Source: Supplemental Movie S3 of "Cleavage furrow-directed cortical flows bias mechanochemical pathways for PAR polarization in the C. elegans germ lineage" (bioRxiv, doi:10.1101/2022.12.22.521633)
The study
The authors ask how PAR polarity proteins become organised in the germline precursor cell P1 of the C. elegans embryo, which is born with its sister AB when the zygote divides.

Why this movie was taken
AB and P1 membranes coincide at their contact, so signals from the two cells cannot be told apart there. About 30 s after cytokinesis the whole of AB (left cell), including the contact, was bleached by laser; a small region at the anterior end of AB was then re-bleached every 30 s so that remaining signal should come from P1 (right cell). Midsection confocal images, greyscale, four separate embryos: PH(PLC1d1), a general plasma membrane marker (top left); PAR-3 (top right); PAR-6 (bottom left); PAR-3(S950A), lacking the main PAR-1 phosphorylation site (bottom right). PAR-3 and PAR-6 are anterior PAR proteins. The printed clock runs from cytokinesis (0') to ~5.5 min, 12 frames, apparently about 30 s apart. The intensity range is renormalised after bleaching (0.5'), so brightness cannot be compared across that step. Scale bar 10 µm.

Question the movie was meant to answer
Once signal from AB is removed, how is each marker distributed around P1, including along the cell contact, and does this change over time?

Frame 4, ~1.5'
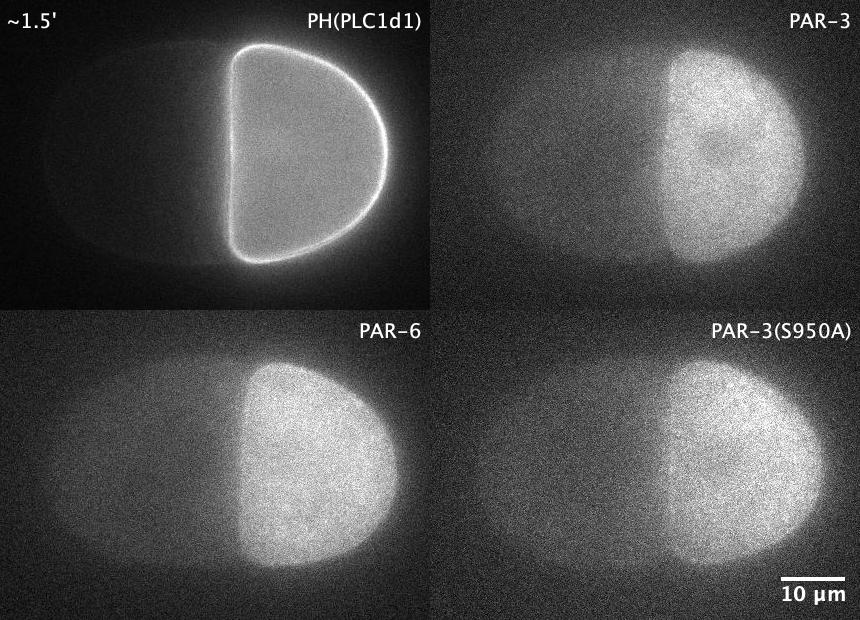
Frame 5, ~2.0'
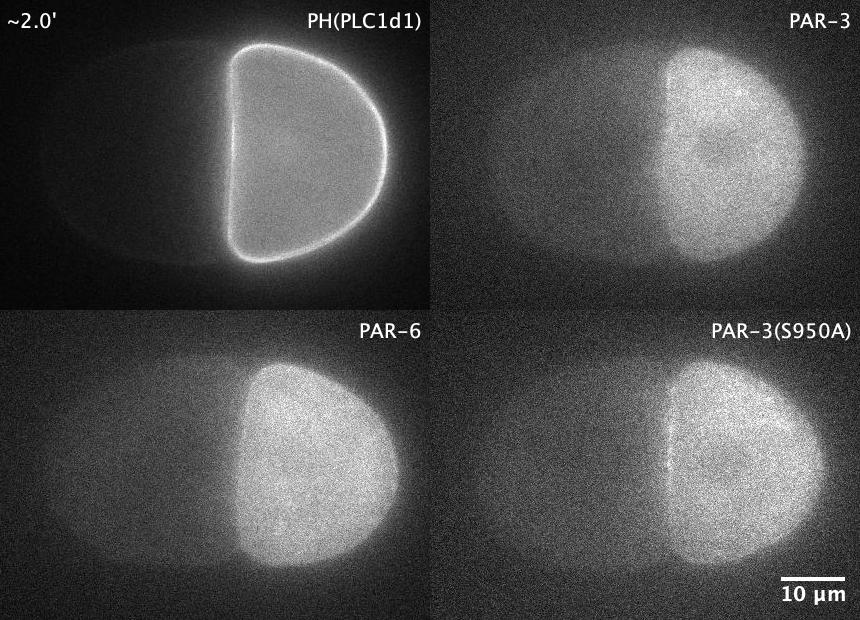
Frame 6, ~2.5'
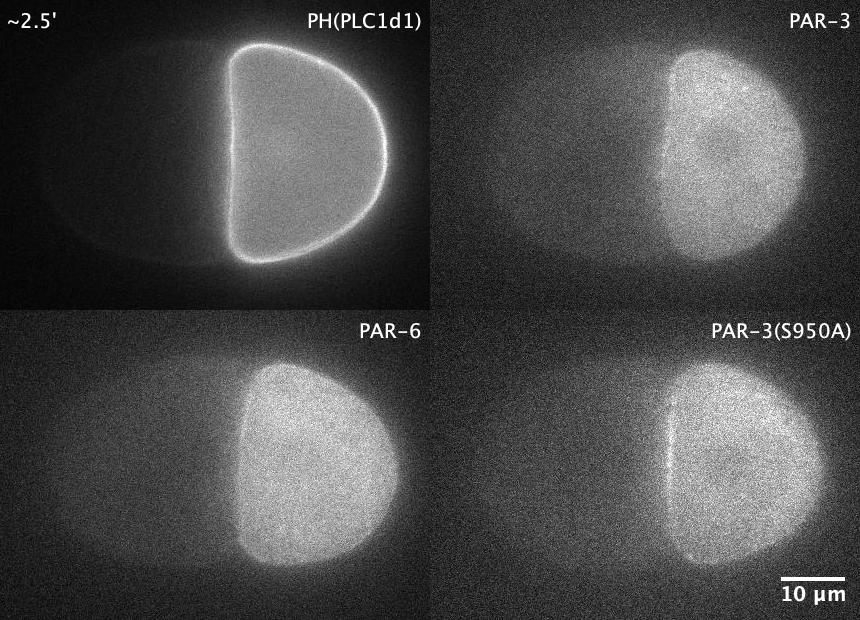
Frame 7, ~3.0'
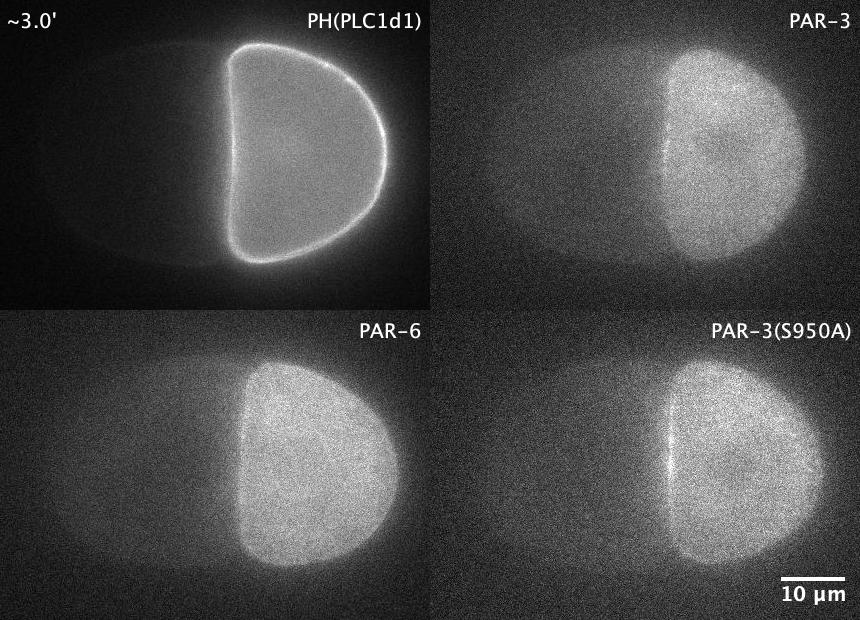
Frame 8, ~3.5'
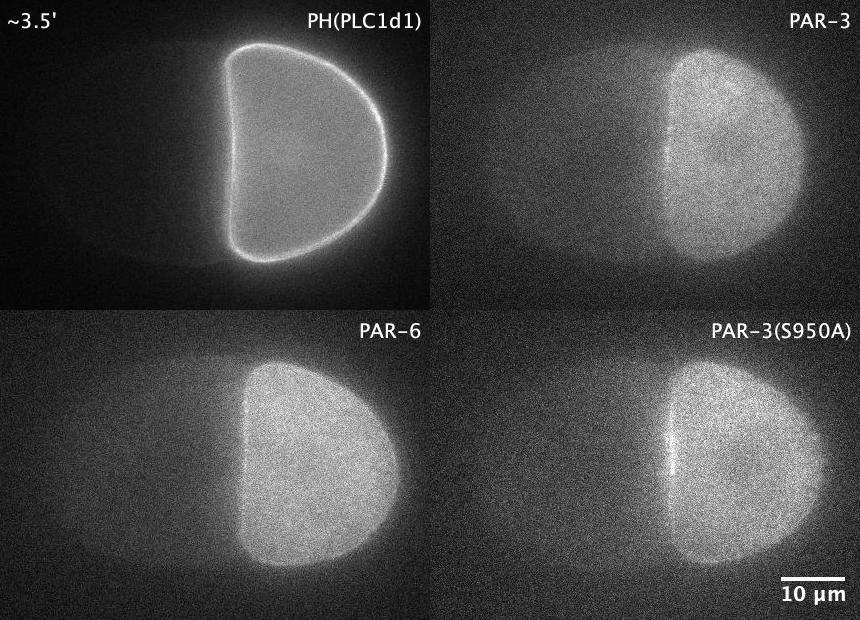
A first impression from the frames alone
The wild-type PAR-3 return lags and then climbs, whereas S950A rises early and levels off. Frames: wild-type PAR-3 shows no convincing contact line until about 3.0' and is still gaining at about 5.5'. S950A is clear by about 2.0' and nearly level after about 3.0'. Knowledge: simple exchange of bleached for fluorescent molecules at constant rates, from a well-mixed cytoplasm, recovers fastest at first and then slows. Inference: a lag followed by a rise looks more like loading that switches on or reinforces itself in P1, for example as PAR-1 inhibition weakens locally or as clusters nucleate. Losing S950 might shorten that delay as well as raise the level. Noise and early cytoplasmic mixing could create an apparent lag, and there is one embryo of each.

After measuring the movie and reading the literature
PAR-3 reloads slowly onto P1's contact membrane
In the one wild-type embryo shown, the polarity protein PAR-3 takes about two minutes to start reappearing on the germline precursor's contact membrane after bleaching, and in the one embryo with a PAR-1-resistant form it appears sooner; the paper's supplementary plot already shows this pattern, and the movie cannot tell the cause.

When a C. elegans zygote divides, its germline daughter P1 must rebuild polarity. The movie bleaches the sister cell and the shared contact, then watches anterior proteins return on P1's side. The first reader saw wild-type PAR-3 return after a delay and keep climbing, while PAR-3(S950A), which escapes PAR-1, rose early and flattened. The test that would explain this, bleaching at several ages, was not done, and the movie has one embryo per genotype.

In the wild-type embryo the delay is there: no measurable line through 2.0', a weak one at 2.5', a clear one from 3.0'. Constant-rate loading from the bleach is rejected in the upper contact (p=0.007) but not over the whole contact (p=0.09). Weak lines would be missed at 1.0', while added lines of height 20-30 are recovered from 1.5'.

The S950A embryo is earlier by line height, reaching half its level at about 1.6-1.9' against 3.0'. By integrated signal the intervals overlap, at 2.4-2.7' against 3.0'. It too shows no line at 0.5-1.0', and its plateau is a plateau of height: the line broadens and total signal does not clearly stop rising. Late gain in wild type is supported over the whole contact, not in the upper part alone, and fading cytoplasm exaggerates it by eye.

The authors have plotted this. Fig. S6C gives contact amplitude at +1', +3' and +5' in 7 and 6 embryos; by eye wild type goes about 30, 90, 240 and S950A about 100, 1050, 1280. That matches late gain against early near-saturation, with wide intervals. Relative to +5', both are near 0.1 at +1', so S950A may speed the rise without shortening a delay. No passage I retrieved discusses these kinetics.

The most economical account is timed loading in a newborn cell. In unbleached P1 cells the same paper shows PAR-3 clusters (n=8) and posterior PAR-6 (n=6) increasing over the first minutes (Fig. S1B,C), and says aPARs load late; a 2026 study agrees. PAR-2 leaves the contact over the same period in Movie S1, though smoothly and with no step at 2'. Slow exchange of a bleached pool remains possible, because constant-rate recovery is not rejected for S950A, whole-contact PAR-6 or whole-contact wild type. Self-reinforcement and PAR-1 gating are untested. I score it low: plotted by the authors, mechanism open.

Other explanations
1) Slow exchange of a persistent bleached pool (close to the authors' 'persistent, intrinsically stable pool'). For: a line existed at the same place before bleaching; constant-rate recovery is not rejected for whole-contact wild type, PAR-6 or S950A. Against: upper wild-type lag (p=0.007). About 0.2.
2) Detection and background as the main cause of the apparent lag and lead. For: cytoplasm is brightest early, weak lines in frame 3 are missed, free-width early heights go negative, S950A amplitude is several times larger in S6C, and at +1' both genotypes are near 0.1 of their +5' value by eye. Against: added lines are recovered in frames 4-6; S6C amplitudes are background-modelled. About 0.15; likely contributory.
3) Self-reinforcing loading as the specific cause of the lag. For: feedback is described for zygote PAR-3. Against: a plain onset delay fits; S6C has three time points and wide intervals; no test here separates them. About 0.05.
4) Depleted cytoplasm beside the contact. Wild-type cytoplasm there is maximal by 1.0' (160), before any line, so rejected for wild type. In S950A it is still recovering (113, 119, 131 at 0.5-1.5'), so it may explain part of that lag.

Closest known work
Nearest is the source paper itself (Figs S6C, S1B,C). Nearest other paper opened: PMC13170641 (by keyword; its preprint PMC12632793 seen in search only). Same: newborn P1, aPARs largely cytoplasmic plus an early contact pool, then loading while pPAR-to-aPAR feedback is low. Differs: the passages read contain no bleach-recovery curve and no S950A. PMC11383301 (by keyword): PAR-3 oligomerisation and recruitment feedback in the zygote, about 8.5 s half-time; differs in stage and cell. PMC5563072 (by keyword): nothing on P1 kinetics in the passages returned. PMC6584329, PMC5583741: abstracts only. Left as new: at most the 30-s time course of one embryo per genotype, and the note that S950A flattens in height but not clearly in total signal.

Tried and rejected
Free-width fits give negative early wild-type heights, so fixed width was used for timing. Fixed width fails for late S950A because the line broadens, so area was used. Kinetic fit crashed once and was redone (19, 25). My first version compared S950A area with wild-type height; a check compares like with like, and strengthened both the S950A lead by height and the late wild-type gain over the whole contact. Posterior edge sharpness is roughly steady after bleaching, so a global focus change does not explain the broadening; local contact tilt is not excluded. Background is steady from frame 3, so there is no sign of per-frame rescaling. S4 PAR-3 contact signal is AB plus P1 and was not counted. S6C was read by eye, not digitised.

